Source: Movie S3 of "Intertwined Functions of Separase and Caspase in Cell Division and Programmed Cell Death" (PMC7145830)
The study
The authors use mutants of the separase gene sep-1 and the caspase gene ced-3, singly and together, to ask whether these two related cysteine proteases share roles in cell division and programmed cell death.

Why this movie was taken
It is one of a set comparing single and double mutants inside the mother under the same conditions. It shows a live gravid adult of genotype sep-1(e2406); ced-3(n717), carrying ruIs32 (pie-1::GFP::H2B), a GFP-tagged histone that marks chromosomes (green). sep-1(e2406) is temperature-sensitive; the stage was held at 19.5 ± 0.2 °C. Worms were grown at 15 °C overnight from mid-L4, then immobilised with levamisole in meiosis medium on an agarose pad. Single panel, widefield fluorescence, 20X objective; the methods describe scanning several focal planes per time point. One image per minute is stated; the file has 121 frames. No clock or scale bar is visible in the frames supplied.

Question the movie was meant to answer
How do the embryos inside this double mutant look over time, in their shape and in the behaviour of their chromosomes?

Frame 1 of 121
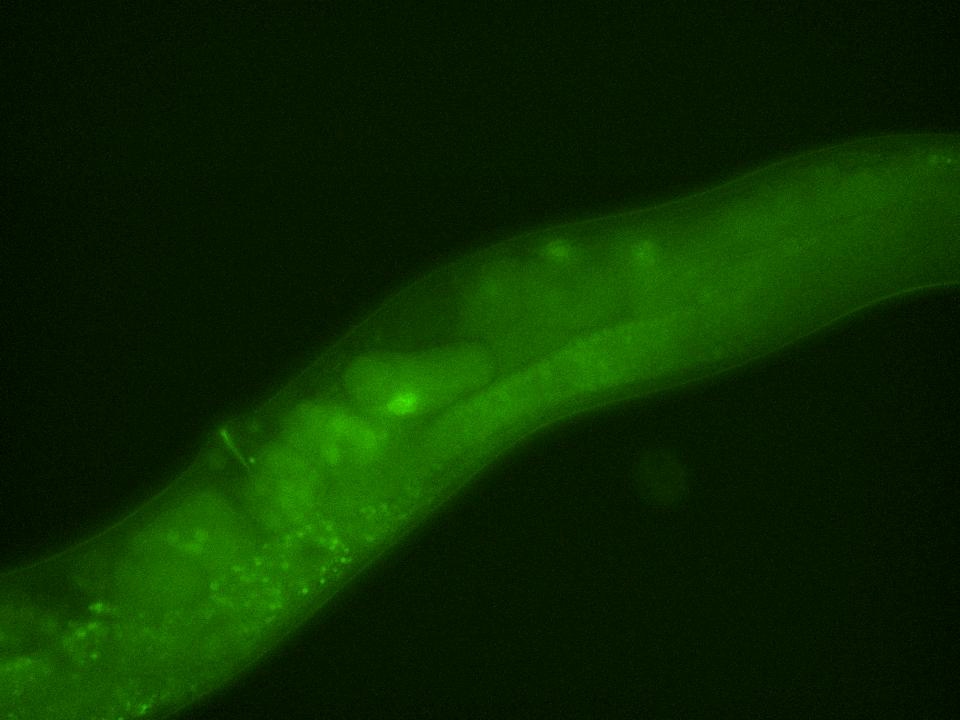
The hermaphrodite's gonad works as an assembly line: oocytes mature in single file, are fertilised in the spermatheca, and pass into the uterus, where they finish meiosis, build an eggshell and divide until laid through the vulva. Separase (SEP-1) cuts cohesin so that chromosomes can part at anaphase, and also drives cortical granule release. In other work, sep-1(e2406) alone mainly weakens granule release and has little effect on segregation (PMC5919728). The caspase CED-3 drives apoptosis. Here both proteases are impaired, and GFP::H2B reports germline and embryonic chromatin.

At the start, the embryos already look abnormal. A bright, elongated one between the vulva and the gonad narrows to one end instead of forming an oval, which suggests a soft or incomplete shell moulded by the uterus. It holds one large, bright chromatin mass, perhaps DNA that replicated without separating, though overlapping nuclei could look similar in widefield. Its neighbours toward the slit-like vulva have blurred outlines and uneven chromatin lumps, and an embryo beyond the vulva shows a small cluster of nuclei. Between the elongated embryo and the gonad lies a dimmer region with faint seams and barely visible nuclei, perhaps a younger embryo, with two bright, probably oocyte, nuclei near it. The scattered granules are probably intestinal autofluorescence, not histone.

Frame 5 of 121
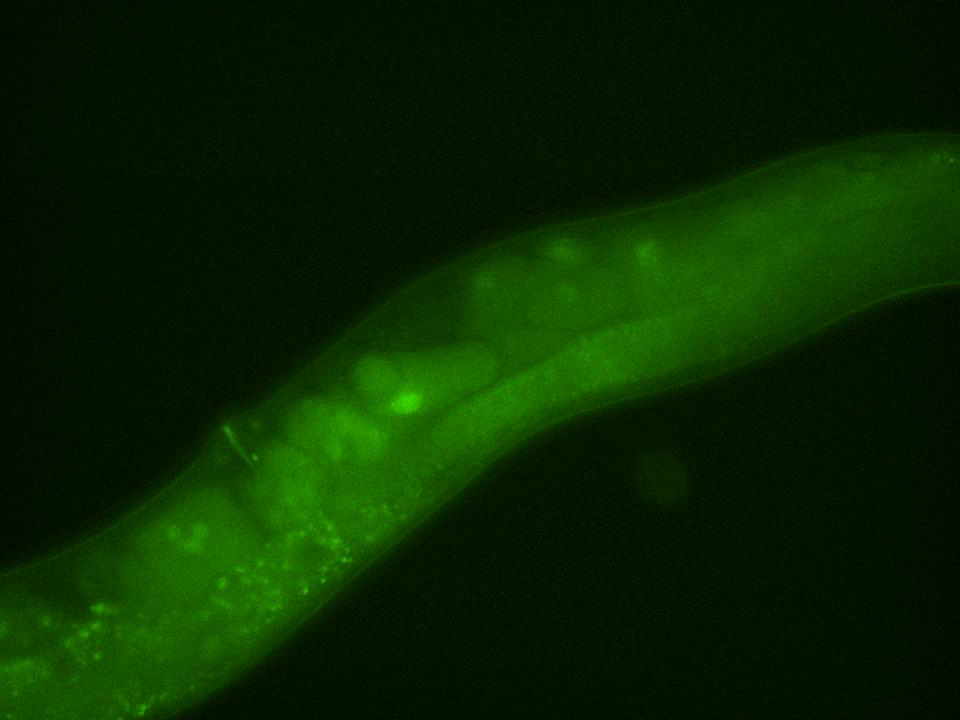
The elongated embryo is changing shape within about four minutes while its chromatin stays together. A rounded bulge is hinted at by the second frame and plain by the third, and by now a lobe stands out at the end toward the vulva, with a groove between it and the rest of the embryo. The GFP::H2B mass lies near the inner end of that groove, still as a single bright body.

One reading is that the actomyosin cortex is furrowing although the chromosomes have not parted. The lobe could instead be cortical blebbing, or an existing cell rounding up. A focus shift may sharpen the boundary, so completed cleavage cannot be claimed.

The embryos around the vulva show no clear chromosome separation. In the dim region next to the oocytes, a round nucleus comes steadily into view in the middle of one cell, and a second, more diffuse one lies across a faint seam on its vulva-facing side. Because seams enclose them, these are more likely cells of young embryos than arrested oocytes, although refocusing probably helps to reveal them.

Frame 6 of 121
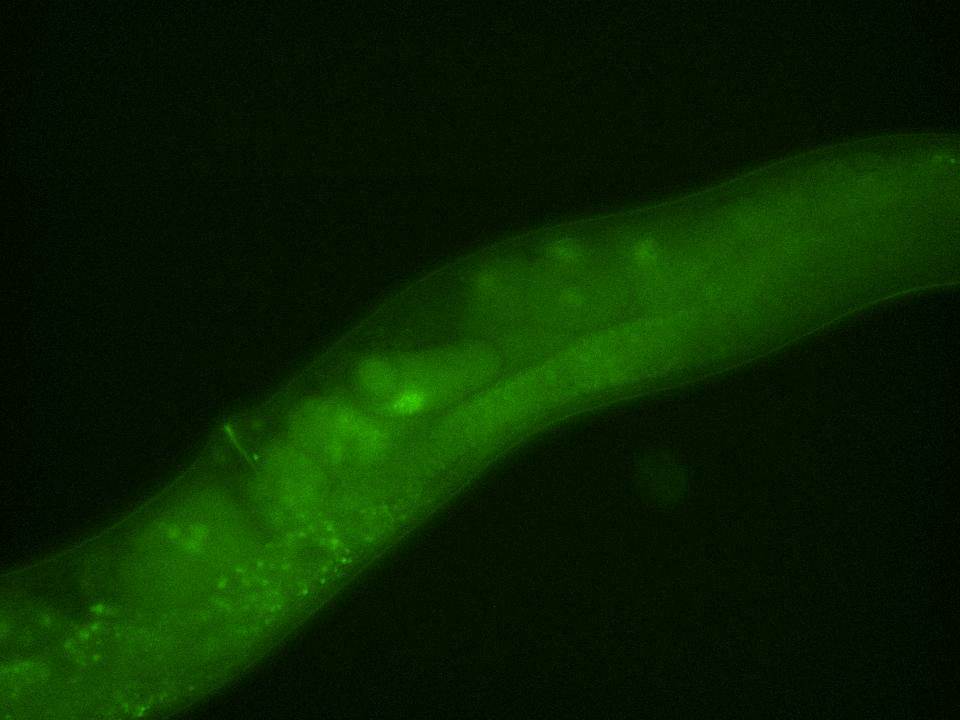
The elongated embryo may be starting to condense its chromatin. Over this minute its GFP::H2B mass turns from a compact, smooth body into a slightly broader, grainier one, yet it stays single, with no second set moving away. Graininess is what chromatin shows as it gathers into strands before mitosis, so the lobe beside it need not be a cytokinetic furrow, which would normally follow chromosome separation; cortical contraction could raise it at other times too. One frame is thin evidence, though, and a small focus shift could also spread and dim the signal.

The lobe keeps its rounded shape and holds no visible chromatin of its own. The groove marks it off on one side, but cytoplasm still seems to continue beneath it near the chromatin, so a one-sided furrow or a bleb is likelier than a finished division. In the young embryo beside the oocytes, the central nucleus stays round. The other embryos and the oocytes show no clear change.

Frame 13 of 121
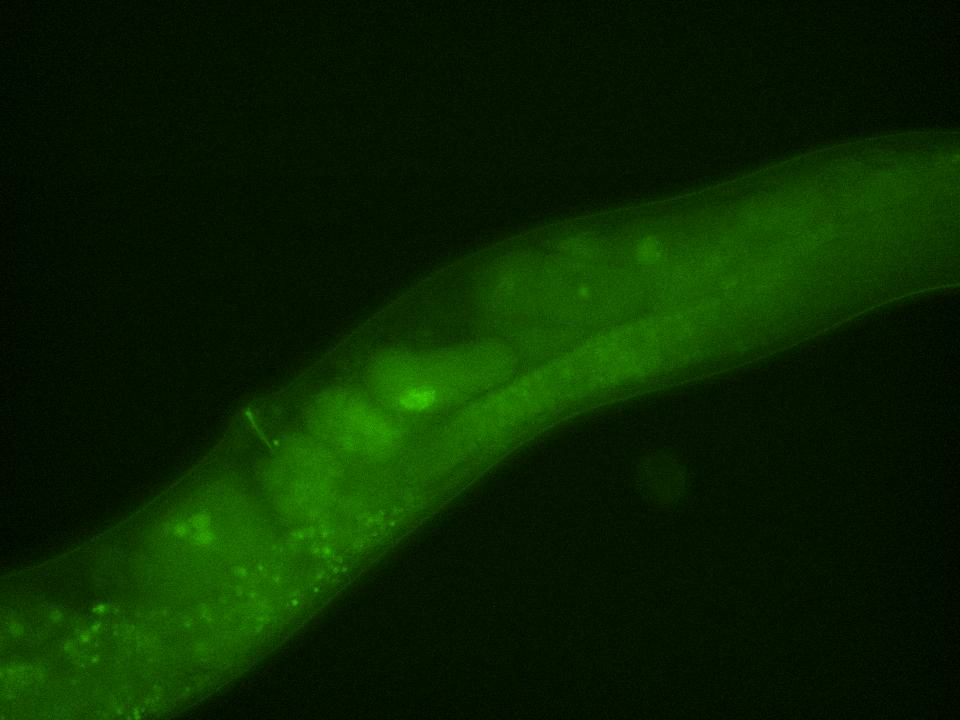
The young embryo next to the oocytes is entering mitosis. Its central nucleus is round or bilobed for the first three minutes, breaks into a curved strand at about four, then gathers within two minutes into a small, bright, compact spot. Chromosome condensation, loss of the nuclear envelope and congression onto a plate would explain this sequence, and refocusing would not, because the oocyte nucleus beside it stays equally round and bright. A separate, diffuse nucleus on its vulva-facing side blurs out of view, so I cannot say whether the embryo holds one cell or two.

The elongated embryo loses its lobe. It is distinct for the first few minutes, then blurs and merges with the main body, leaving a broad, smooth end with no clear groove. A regressing furrow and a retracting bleb would look alike. Meanwhile its GFP::H2B grows coarser but stays one broad, oval body with no second set parting from it, so the lobe came and went without chromosome separation.

The nuclei beyond the vulva remain clustered without visible division.

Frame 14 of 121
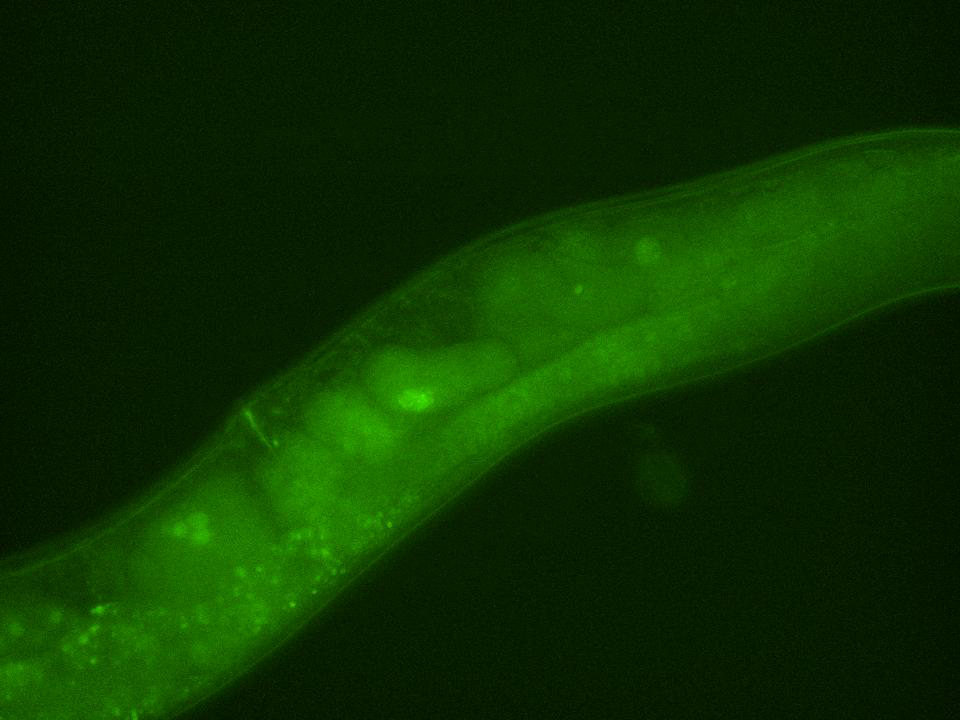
The young embryo beside the oocytes is probably at metaphase. Its GFP::H2B stays a small, intensely bright spot for a third minute, as expected of fully condensed chromosomes held on a plate, while the oocyte nucleus behind it keeps a broad, round signal. The plane has moved, as the sharper body wall shows, but the spot remains as compact, so condensation is a better explanation than refocusing. The chromosomes have not yet parted; that step will need enough separase to cut cohesin.

The elongated embryo does not visibly advance. Its chromatin remains one oval body, and the small gain in sharpness is no more than the focus shift could produce. The groove does not reappear in this different plane, which modestly favours real regression of the lobe. The embryos around the vulva, and the clustered nuclei beyond it, show no division.

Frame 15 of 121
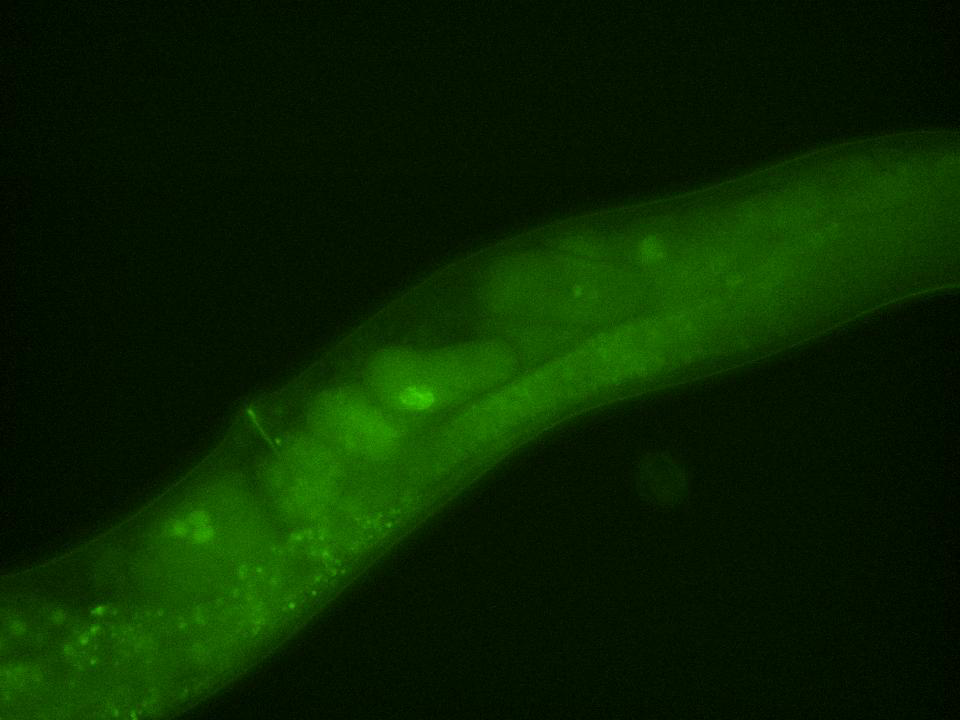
The young embryo next to the oocytes is beginning anaphase. A faint second patch of GFP::H2B now appears close beside its bright, compact spot, on the oocyte-facing side, which suggests that one set of chromosomes is moving away and out of focus. At this stage the pair is only just resolved, so one frame cannot exclude refocusing. If it is real, residual SEP-1 is cutting cohesin here.

The elongated embryo keeps all its GFP::H2B in one oval body, which now shows uneven internal texture, with brighter strands around a dimmer patch. Such a pattern would fit a large nucleus holding partly condensed chromatin, perhaps an enlarged set of chromosomes that never separated. The graininess has grown over several minutes in more than one plane, so refocusing alone is unlikely. No second chromatin mass moves away and the groove does not return.

The oocyte nucleus stays broad and round, and ovulation has not begun. Beyond the vulva, the clustered nuclei hold the same arrangement, giving no sign of mitosis there.

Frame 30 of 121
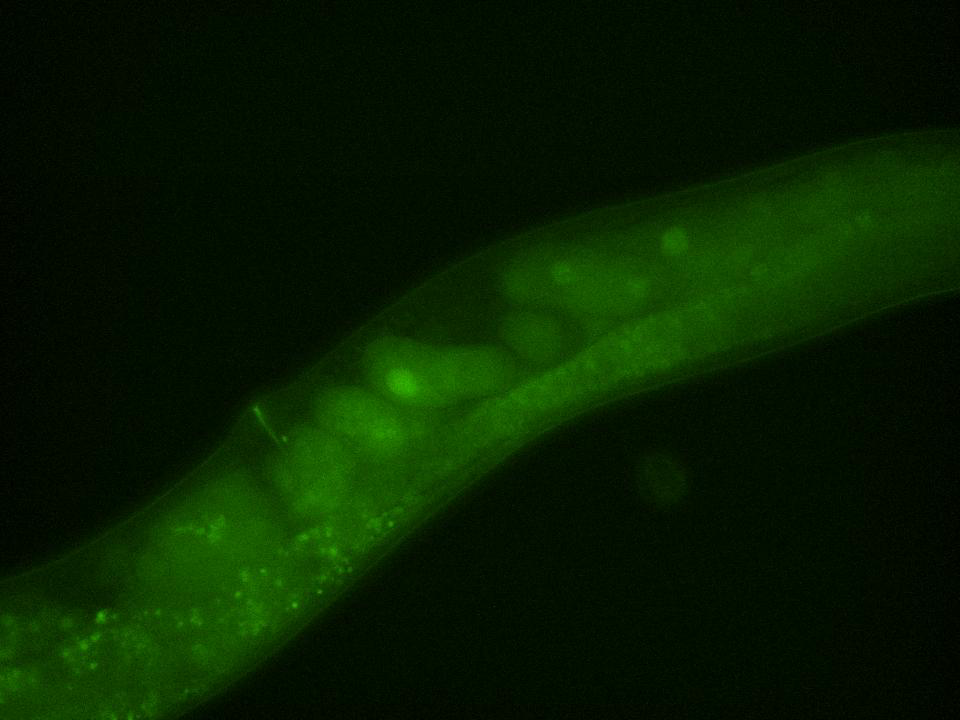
The young embryo next to the oocytes completes a chromosome division. Its two close GFP::H2B sets move steadily apart over about ten minutes and swell into round nuclei, so weakened SEP-1 still cuts enough cohesin for anaphase, although cohesin cannot be seen. One nucleus ends near the middle of the embryo and the other close to its oocyte-facing end. An off-centre division like that would fit the unequal first cleavage into a large AB cell and a small P1, but a diffuse third patch at the vulva-facing end could be another cell or an overlapping embryo. No furrow is clear, yet membranes are unlabelled. A dim rounded body moves in beside it, with no visible chromatin.

The elongated embryo keeps one GFP::H2B mass, which turns from coarse strands to a smooth, rounded body within about ten minutes, as if an interphase nucleus had re-formed without separation.

Beyond the vulva, the clustered nuclei shrink into small, bright, angular bodies by about ten minutes, then stretch into a ragged line joined by a strand. Chromosomes have probably condensed and begun to pull without parting cleanly.

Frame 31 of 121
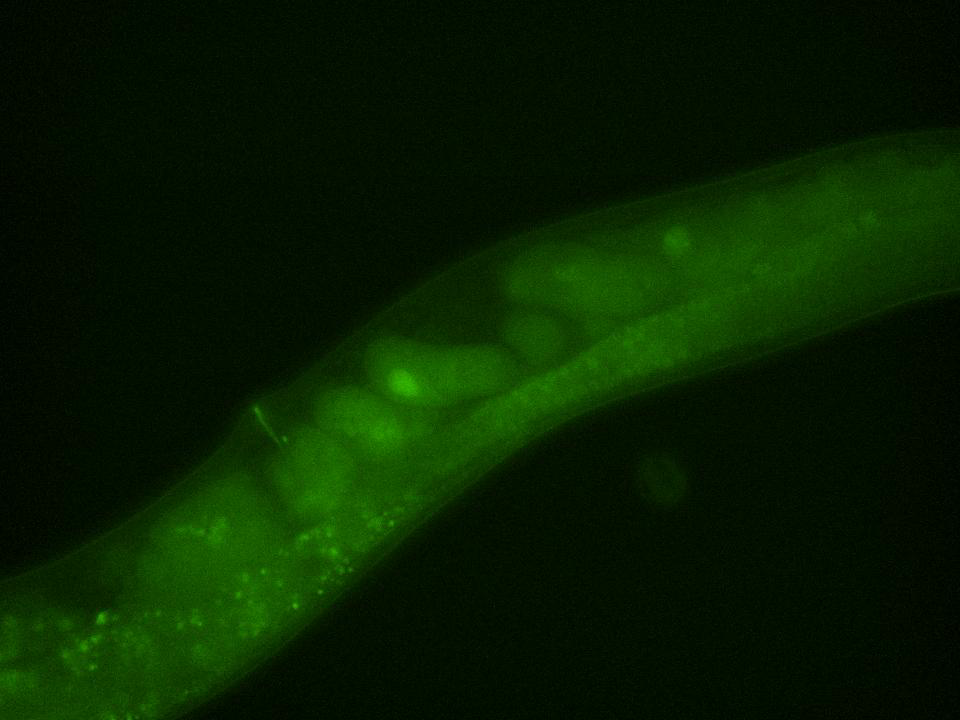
The young embryo near the oocytes is probably entering its next mitosis. The vulva-facing nucleus changes from a round body into a dim, grainy, irregular patch, and its partner fades from view. A nucleus loses its crisp, round signal in this way when its chromosomes condense and its envelope breaks down, releasing unbound histone. Refocusing could contribute, but the oocyte nucleus beside it stays just as round and bright, so a lost plane does not explain the change well. No plate has formed yet, and no boundary shows between the two nuclear positions.

The rounded body beside it still shows no chromatin, so it could be an anucleate fragment or a cell whose nucleus lies in another plane. The elongated embryo keeps its single chromatin mass, smooth and rounded; its small change in outline is too slight to read. The oocyte nucleus stays broad and round, with no sign of maturation.

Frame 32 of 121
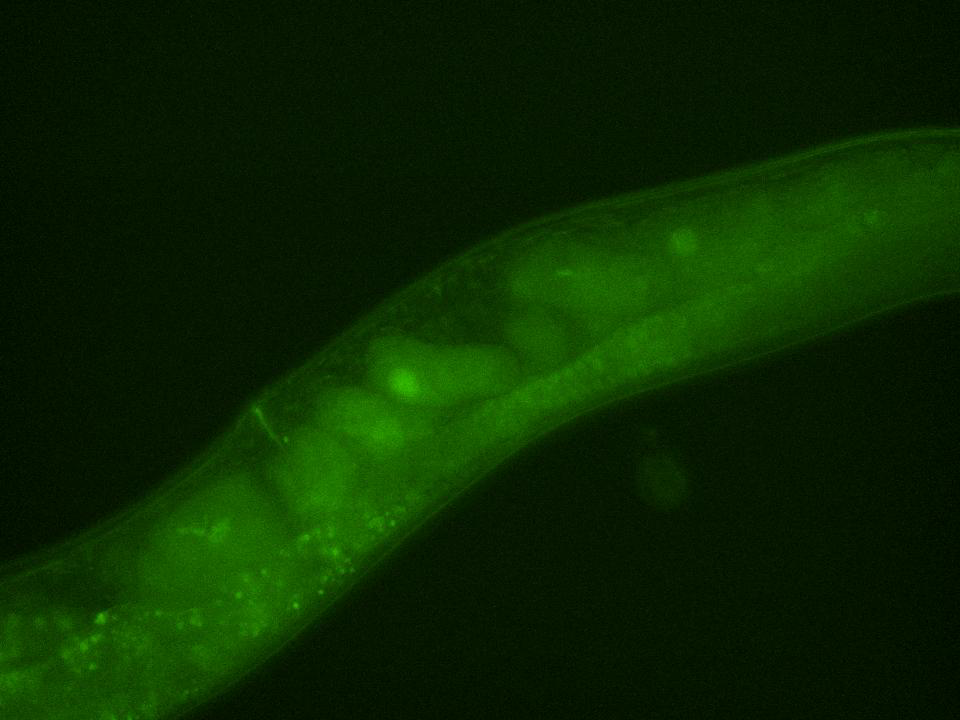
The embryo near the oocytes has probably reached metaphase in one cell. In the half nearer the vulva, the faint, grainy GFP::H2B patch tightens within a minute into a thin, bright bar, as expected if condensed chromosomes have lined up on a plate seen edge-on. The focal plane has moved, since the body wall sharpens, but a plane change would not turn a diffuse patch into a narrow bar.

The bar lies roughly along the embryo's long axis, implying a crosswise spindle. In normal two-cell embryos the anterior cell, AB, divides crosswise and ahead of its sister, which would fit a bar appearing in only one half; still, the other nucleus could simply be out of focus. No boundary between the halves is visible, so cytokinesis remains unproven. Chromosome separation has not begun.

The elongated embryo keeps its single chromatin mass, and the oocyte nucleus stays round.

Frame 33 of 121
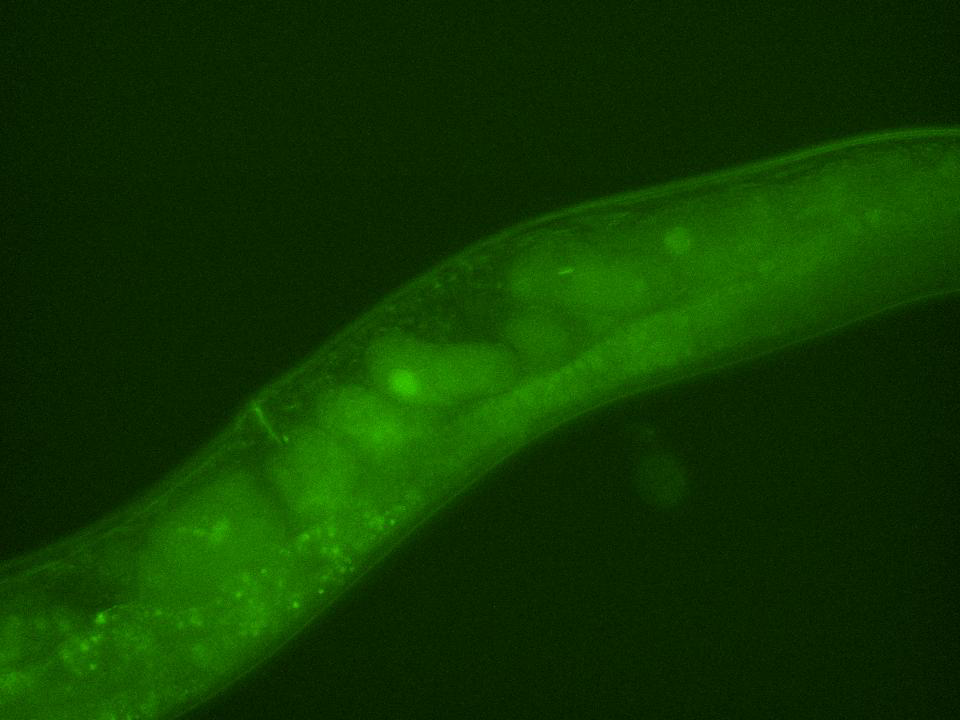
The embryo near the oocytes probably remains at metaphase. Its GFP::H2B bar has persisted for a minute and sharpened into a thin, slightly tilted rod, which strengthens the case for condensed chromosomes on a plate seen edge-on rather than a passing focus effect. It stays a single line, so anaphase has not visibly begun. Normal early embryos hold metaphase only briefly, so one minute without separation does not show that weak SEP-1 is delaying this cell. The first division also suggests that some separase activity remains.

A faint, small spot in the oocyte-facing half may be the other cell's chromosomes starting to gather. That cell would then trail by a minute or so, as P1 trails AB. The polarity is still uncertain, because sperm normally enters an oocyte's leading end and makes it posterior, which would put P1 toward the vulva. No clear boundary separates the halves.

The elongated embryo keeps one chromatin mass, and the oocyte nucleus stays round. The clustered chromatin beyond the vulva only blurs, probably through refocusing.

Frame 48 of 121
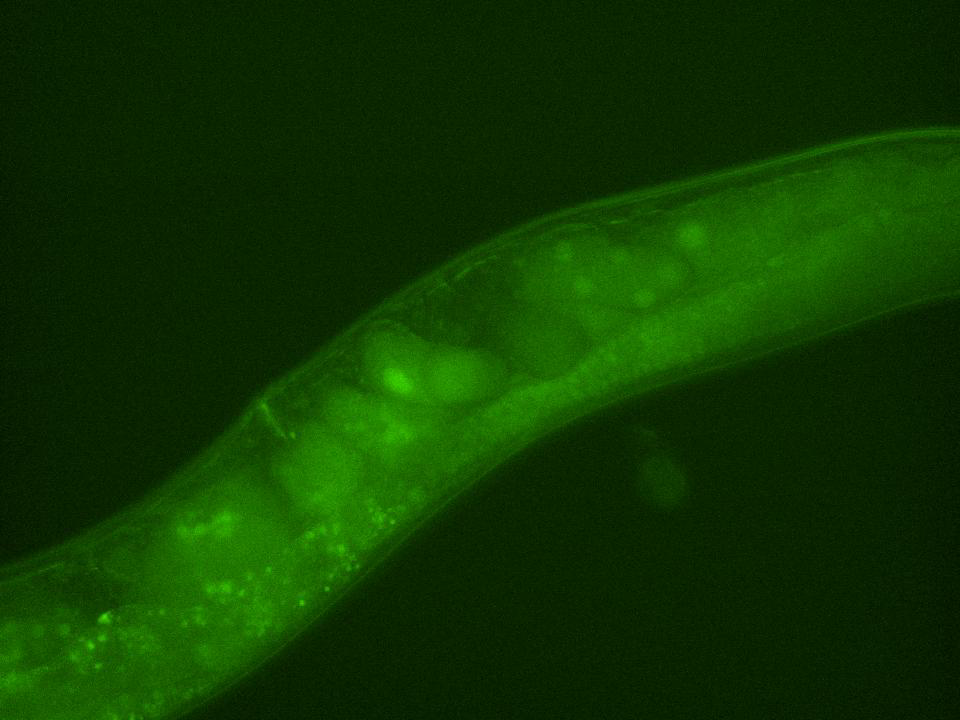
The embryo near the oocytes has completed a second round of chromosome separation, about 20 minutes after the first, so SEP-1 retains enough activity here to cut cohesin. Two minutes in, its metaphase bar splits crosswise into two close sets, while the other half shows one compact spot; a minute later that spot also parts. A one-minute lag fits AB ahead of P1. By the end at least five rounded GFP::H2B patches lie in the embryo, the one nearest the oocytes broad and blurred, so one may belong to an overlapping cell. A notch indents its margin midway, then softens. A brighter nucleus appears below it and fades, but a dark seam shows it belongs to a separate neighbour.

The elongated embryo is grooving again, about 35 minutes after its first lobe. The groove appears within five minutes and deepens, setting off a rounded, oocyte-facing lobe with no discrete chromatin. The bright mass stays whole, smooth and oval throughout. Cytokinesis normally follows chromosome condensation and separation, and neither is seen here, so cortical contraction independent of anaphase is a better guess. Closure is not shown.

